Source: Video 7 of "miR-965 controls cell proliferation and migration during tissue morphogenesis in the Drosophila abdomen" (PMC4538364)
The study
The authors delete miR-965 in flies, put it back, and film the abdominal epidermis of living pupae. Histoblasts are small diploid progenitors of the adult abdominal epidermis, lying in nests among large polyploid larval epidermal cells.

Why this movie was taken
It is the genetic rescue sample, to be compared with control and miR-965 mutant pupae filmed in the same growth phase. In the Rescue allele the miR-965 hairpin was put back into the deleted locus. esg-GAL4 drives cytoplasmic GFP (green) in histoblasts; H2-RFP (red) marks nuclei, large in larval epidermal cells and small in histoblasts. Single panel; anterior (A) at top, posterior (P) at bottom. ADHN and PDHN label anterior and posterior dorsal histoblast nests. The printed clock runs from 23:00:00 to 42:40:00, apparently hours after puparium formation, about 10 min per frame (worked out from the clock and 119 frames). Scale bar 100 µm.

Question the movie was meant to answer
How do the histoblast nests and the surrounding larval epidermal cells behave over this period when miR-965 has been restored?

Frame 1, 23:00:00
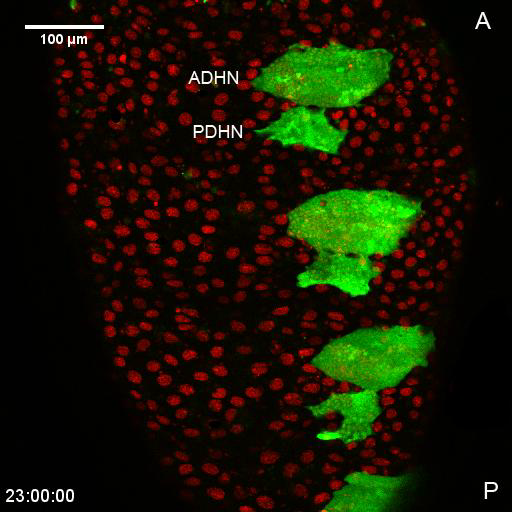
The dorsal abdominal epidermis is being replaced. Large polyploid larval epidermal cells (LECs) still form most of the sheet, and each segment carries an anterior and a posterior dorsal histoblast nest that will build the adult epidermis. From other work, histoblasts wait in G2 arrest through larval life, divide rapidly after pupariation under ecdysone, then divide more slowly while spreading. LECs meanwhile are extruded basally, die and are engulfed by hemocytes, so the epithelium stays sealed. Expansion therefore depends on histoblast division, migration and LEC removal together. This pupa tests whether returning the miR-965 hairpin to its deleted locus is enough to restore that coordination; the answer needs comparison with the control and mutant movies.

At 23 h, the nests are already sheets rather than small clusters, so the early divisions have probably largely finished. Esg-driven GFP marks three anterior–posterior pairs and part of a fourth anterior nest; the labelled ADHN spans roughly 175 µm. Within each pair the nests have just made contact, but small gaps remain along the join. The PDHNs are smaller, with pointed margins probably reflecting histoblasts pushing between LECs. Large, widely spaced H2-RFP nuclei still fill the territory between segments and beside the nests, so most replacement lies ahead.

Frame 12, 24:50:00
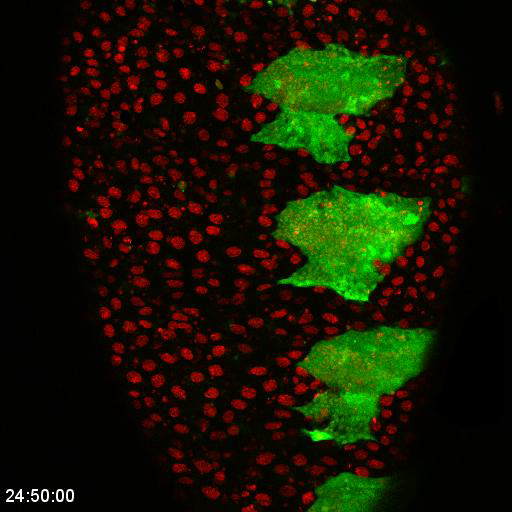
Each segment's anterior and posterior nests are merging into one histoblast sheet, the step that replaces the last larval cells between them. In the second pair, the gaps along the join close within about 40 min. The labelled ADHN and PDHN form a broad join by about 24:00. In the third pair, the PDHN's arms close round a bay of LECs: by 24:40 histoblast GFP overlaps at least two LEC nuclei still inside it, so histoblasts are reaching over or beneath these LECs before they are gone. The closed seams hold no intact LEC nuclei, whereas LECs persist in the notches flanking each join; whether the missing LECs were extruded or pushed aside is not resolved here.

The sheets also advance into LEC territory: the labelled ADHN widens from about 175 to 205 µm, growing at both lateral ends. Pointed PDHN corners persist and shift outward, consistent with leading histoblasts crawling between LECs. Continued division probably contributes, but single mitoses cannot be resolved. Away from the nests, the LEC population looks largely intact, so replacement is concentrated at nest borders.

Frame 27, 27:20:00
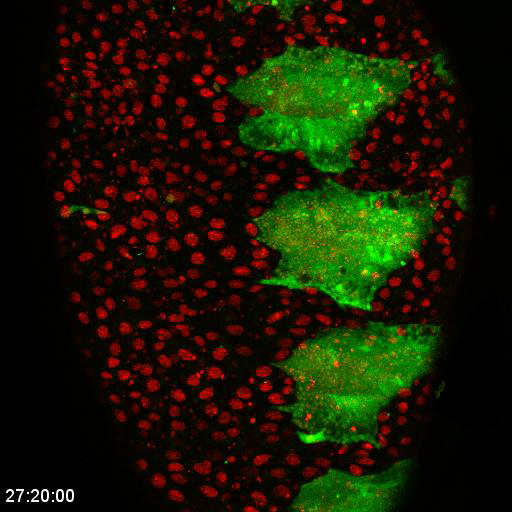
The histoblast sheets now spread mainly around the circumference, replacing LECs at their borders. The labelled ADHN reaches about 240 µm across, while its anterior margin barely advances. LEC territory between segments persists, but the first and second pairs are now separated by only a narrow strip at their closest point.

The notches flanking the joins fill first, and one of them shows LEC death directly. In the third PDHN's bay, the LEC nuclei beneath histoblast GFP break into bright H2-RFP fragments from about 25:20 to 25:50, and by 26:10 the fragments have scattered within a filled sheet. This fits apoptosis with basal extrusion, the debris probably being cleared by hemocytes, which are unlabelled. In the first and second pairs' lateral notches, LEC nuclei overlap the GFP at about 25:20 and the bays are largely closed by 26:00, so the same route is likely there.

The first PDHN's pointed corner rounds into a broad lobe by 27:00, so its neighbours have probably caught up with the leading cells. The lacy anterior-lateral margins suggest histoblasts interleaving with LECs. LECs farther away remain largely intact.

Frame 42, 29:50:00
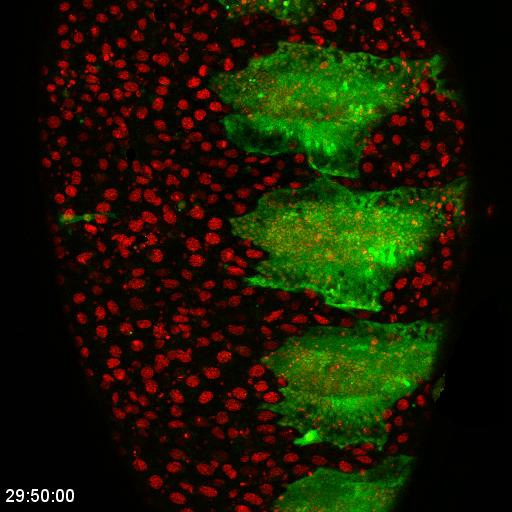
The fused histoblast sheets keep spreading around the circumference, with LECs disappearing exactly where the sheets advance. The second pair's tip moves steadily, roughly 25 µm in 2.5 h. A LEC nucleus abutting that tip disappears between 27:40 and 28:10, before the tip passes its position. In the first pair, a LEC nucleus caught between the ADHN and PDHN lobes flattens, dims and is gone by the end. Both losses suggest local LEC extrusion and death, although burial beneath histoblasts is not excluded.

At the opposite ends, the first two sheets reach small GFP-positive patches, probably the spiracular nests. Fine H2-RFP fragments gather at the second junction, consistent with LEC clearance there. The pairs have thus begun joining neighbouring nests within their segments.

Anterior–posterior expansion remains slow: the first two pairs nearly touch at one point, but LEC bands still separate the segments. Away from the borders, scattered nuclear fragments hint at occasional LEC death, yet the large LEC field ahead remains mostly intact.

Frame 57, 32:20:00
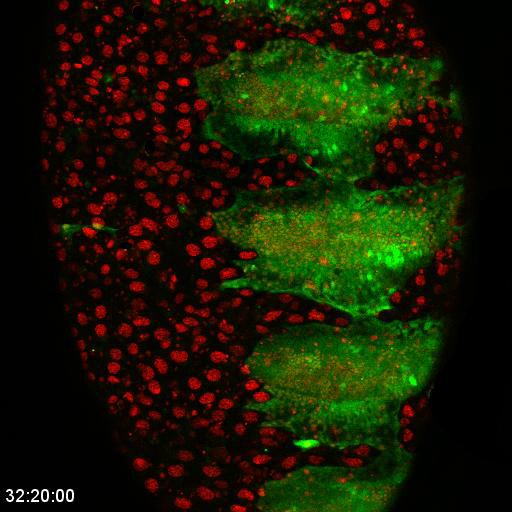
Histoblasts now begin joining neighbouring segments, extending the continuous adult epithelium along the anterior–posterior axis. The first PDHN merges with the second ADHN between about 30:20 and 31:30, the second PDHN reaches the third ADHN by about 32:00, and the third and fourth sheets appear to touch laterally by the end. The segments meet where PDHN lobes project farthest, so LECs are cleared there first, while the remaining LEC bands are divided into dorsal wedges and lateral pockets. The pocket between the third and fourth sheets has lost several LEC nuclei.

All three dorsal fronts keep advancing at a similar pace. In the second pair's dorsal notch, two LEC nuclei barely move as the ADHN and PDHN arms extend past them. Histoblasts thus probably crawl around resistant LECs rather than simply pushing the LEC sheet ahead. Fragmented nuclei farther away suggest sporadic LEC death, but most of the dorsal larval field persists.

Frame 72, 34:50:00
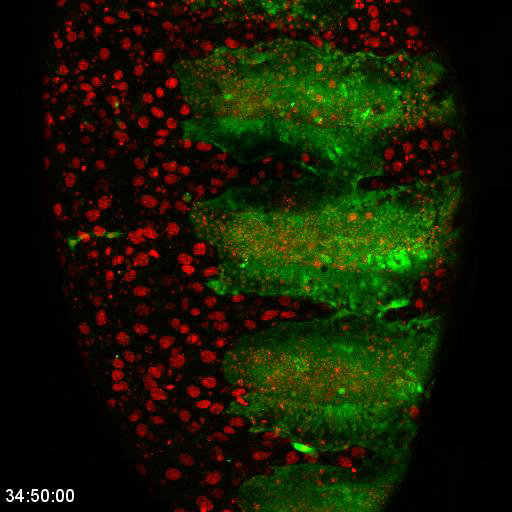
Histoblast sheets keep replacing LECs along their dorsal fronts while erasing the larval remnants trapped between segments. The dorsal ADHN tips of the first three pairs each advance about one to two LEC nuclear diameters, at a similar, steady pace.

In the second pair's dorsal notch, the inner of the two LECs that seemed resistant shrinks and dims between about 33:10 and 34:20, and histoblasts fill its place. That LEC was therefore only delayed; basal extrusion is the likeliest route, though the movie shows only its nucleus. The ADHN then catches up with the slower PDHN spike, which blunts, suggesting that LEC removal releases the histoblasts behind.

Between segments, the junctions widen. The wedge separating the second and third sheets shortens as its innermost LEC nuclei vanish, and the lateral pocket between the third and fourth loses nearly all its nuclei. The lateral pocket between the first and second shrinks but still holds a cluster. Distant LECs largely persist, so clearance remains mainly a border process.

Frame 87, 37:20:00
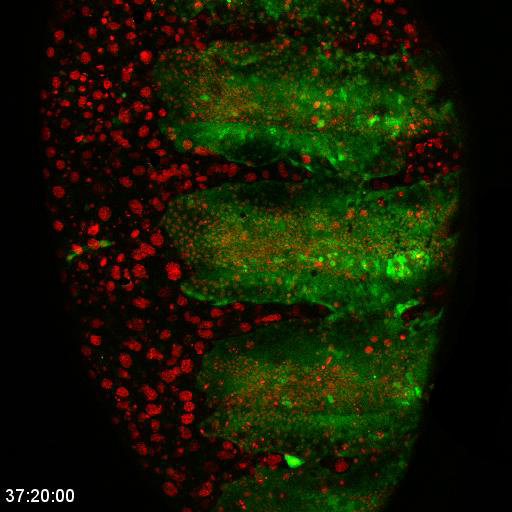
LEC death now feeds directly into the histoblasts' advance, while the surviving dorsal LECs start to stream. At the third pair's dorsal notch, the LEC nuclei squeezed between the ADHN and PDHN arms fragment from about 35:10, the H2-RFP fragments scatter through the sheet's territory by 36:30, and the notch fills with histoblasts. This fits apoptosis and basal extrusion, with hemocytes probably carrying and digesting the debris, though hemocytes are unlabelled.

All three dorsal fronts advance about two LEC nuclear diameters. LECs just ahead of the third front shift dorsally nearly as far, so pushing may contribute there. The wider LEC field moves mainly toward the posterior, at roughly 3–7 µm/h against 2–3 µm/h in the neighbouring histoblast sheets. Because these LECs outrun the sheets and move across the fronts' direction, pushing alone is unlikely to explain it. In other pupae, LECs crawl on apical lamellipodia, first posteriorly and then dorsally (PMC3314956), so active migration is the likelier cause, though protrusions are not visible here.

In the lateral pocket between the first and second sheets, some LEC nuclei break into small fragments but others stay intact. The dorsal wedges narrow but still hold LECs.

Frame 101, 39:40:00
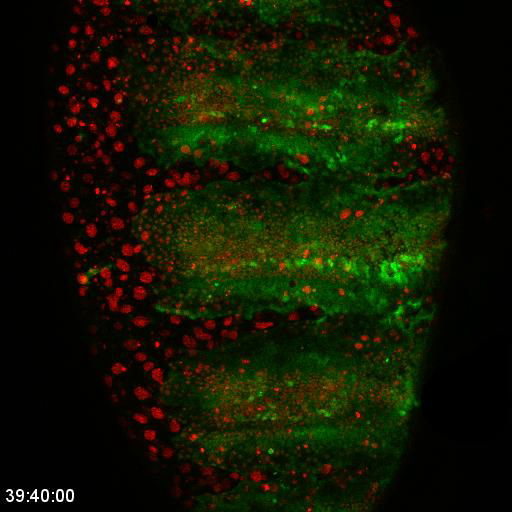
The dorsal LEC field is now on the move as histoblasts close on it. LECs stream posteriorly at about 7–9 µm/h, several times faster than the first and second sheets beside them, and add a dorsal component of about 2–7 µm/h. This extends the active migration inferred earlier, with pushing by the sheets probably adding to it at the fronts. All three dorsal fronts advance about two to three LEC nuclear diameters, so the LEC band narrows. Intact nuclei in the anterior dorsal field fall by about a third, but part of this is LECs flowing out posteriorly, so the share due to death is unclear. At the second front, the leading histoblasts' nuclei are more widely spaced than those behind, suggesting cells flattened or stretched by migration.

The first and second sheets squeeze the dorsal wedge between them to roughly half its anterior–posterior width, crowding its LECs into a row, while its lateral end hardly moves. Two LEC nuclei at the first sheet's posterior margin become surrounded by histoblast GFP without disappearing, so histoblasts can enclose or override LECs before these die.

A single GFP-bright cell between the third and fourth sheets, which has been at the third PDHN's posterior edge since early in the movie, fragments from about 38:30 and is largely gone by 39:20. It is larger than its neighbours but has a small nucleus, so it is probably an abnormal histoblast that died. The first–second lateral pocket still holds intact LEC nuclei.

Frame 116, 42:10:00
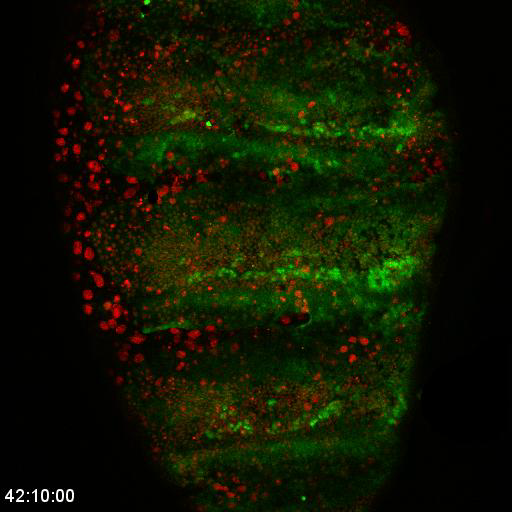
Replacement is now in its closing phase: histoblasts advance faster and the dorsal larval field is disappearing. The second front moves about three to four LEC nuclear diameters, about 20 µm/h, leaving only a narrow LEC strip ahead. The remaining LECs still stream posteriorly and now also dorsally, at about 5–9 µm/h each way. Beside the third sheet, the LEC column dwindles between about 40:30 and 42:10 until almost no large nuclei remain in view. Its nuclei slide toward the curved dorsal edge before they are lost, so some have probably moved out of view; others probably died. Leading histoblasts' nuclei remain widely spaced, consistent with cells spreading thin as they migrate.

The first–second dorsal wedge narrows to a slit and breaks up: from about 40:30 a stretch without LEC nuclei separates a lateral cluster from the LECs nearer the dorsal field. Some intact LEC nuclei still in the dorsal part at 41:40 give way to H2-RFP fragments by 42:10, supporting apoptotic clearance. The second–third wedge narrows too, and its lateral tip is cut off as an islet still holding an LEC nucleus. At least one LEC nucleus surrounded earlier in the first sheet persists, so enclosure does not kill LECs immediately. The first–second lateral pocket is shrinking and losing nuclei.

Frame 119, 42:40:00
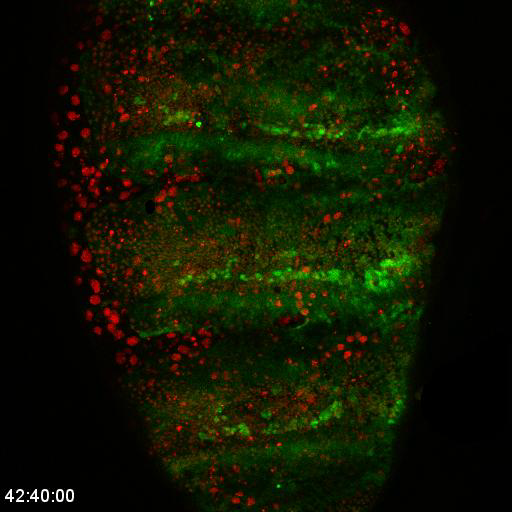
Replacement is nearly complete in the dorsal epidermis but unfinished as the movie ends. The second front advances a little under one LEC nuclear diameter in 30 min, while the large LEC nuclei just ahead shift dorsally by less, so the remaining strip narrows. GFP-bright cells well behind the front also move dorsally, suggesting that the histoblast sheet travels as a body rather than only its edge crawling.

Bright H2-RFP fragments beside the first–second dorsal wedge at 42:10 give way to fragments scattered within the second sheet by 42:30. This fits LEC debris being carried beneath histoblasts, probably by hemocytes. The wedge still holds intact LEC nuclei, and so do the second–third wedge, its islet and the lateral pockets, making these the slowest sites to clear.

With miR-965 restored, nests fuse and spread as LECs are progressively lost, and no gap opens along the fronts; a small unlabelled spot beside the first–second wedge was already within the LEC field hours earlier, so it is not a tear made by replacement. Whether the timing is fully rescued requires the matched control and mutant.

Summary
Histoblasts replace the larval abdominal epidermis by coupling their own spread to LEC loss, so the two populations stay in contact. From about 23:00 to 25:00, the anterior and posterior dorsal nests of each segment fuse. LEC death is first clear at 25:20–25:50, when LEC nuclei overlapped by histoblasts in the third PDHN's bay fragment. From 25:00 to 30:00, the fused sheets spread mainly around the circumference, and LECs vanish at their borders or in bays between advancing lobes. Neighbouring segments join between about 30:20 and 32:20, first where PDHN lobes project farthest, which divides the remaining LECs into wedges and pockets. LEC nuclei squeezed in the third notch fragment from about 35:10. Extrusion and hemocyte engulfment are inferred from other work. From about 35:00 the dorsal LECs also stream posteriorly, reaching 7–9 µm/h at 37:20–39:40, faster than the sheets, and increasingly dorsally. Active LEC migration, known from other pupae (PMC3314956), probably adds to pushing and death. By 42:40, histoblasts cover most of the visible dorsal epidermis. A narrow dorsal LEC strip and some wedge and pocket LECs remain. Division probably adds cells, but single mitoses were not resolved.

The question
The movie clearly answers the descriptive question. With miR-965 restored, paired nests fuse (23:00–27:20), segments join (34:50), dorsal fronts keep advancing (39:40) and LECs are nearly gone from the visible dorsal field (42:40). Nuclear fragments and progressive loss of large nuclei show that LEC removal works, and no gap opens along the fronts. Replacement is incomplete when the movie ends.

The companion films support rescue of the behaviour. In the control, nests fuse, LECs stream posteriorly and sheets advance in the same sequence. In the mutant, the first two segments' dorsal fronts advance only about 15–20 µm in 25 h and LECs persist, although its third sheet spreads about 75 µm. Timing is less certain: by the printed clocks, the rescue's nests fuse earlier than the control's, but its LEC stream and final closure come about 3–5 h later. With one pupa each, staging, temperature or individual variation could explain that. Division and death rates, and dorsal midline closure, are not measured here.

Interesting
1. The second dorsal front accelerates, from roughly 10 µm/h before 34:50 to about 20 µm/h after 39:40. The control's second front also speeds up, earlier and further (about 10 to 30–36 µm/h). In both pupae the front speeds up as the LECs stream, so LEC migration, falling LEC resistance or stronger histoblast migration could explain it. I am fairly confident of the trend, though body curvature affects the rates. Blocking LEC protrusions, or LEC death with p35, would separate these.

2. GFP-bright cells form a transverse row in each of the first three segments by 42:40, and a bright cluster lies laterally in the second well before 34:50. The control forms similar rows, so they belong to normal development. They could be adult oenocyte precursors or cells with higher esg-GAL4 activity. The rows are clear; their identity is a guess. Oenocyte markers, lineage tracing and depth sections would test it.

3. A single oversized, GFP-bright cell at the third PDHN's edge is present through most of the movie, then fragments at about 38:30. It may be a histoblast that failed to divide or that keeps high esg-GAL4 activity. The mutant has similar, larger GFP-bright cells at its PDHNs, so this could be a rare leftover defect or chance. The death is clear, the cause a guess; filming more rescue pupae from the division phase would test it. Two large nuclei within the second sheet also seem to persist from 34:50 to 42:40; overridden LECs or deeper cells such as hemocytes would both fit.

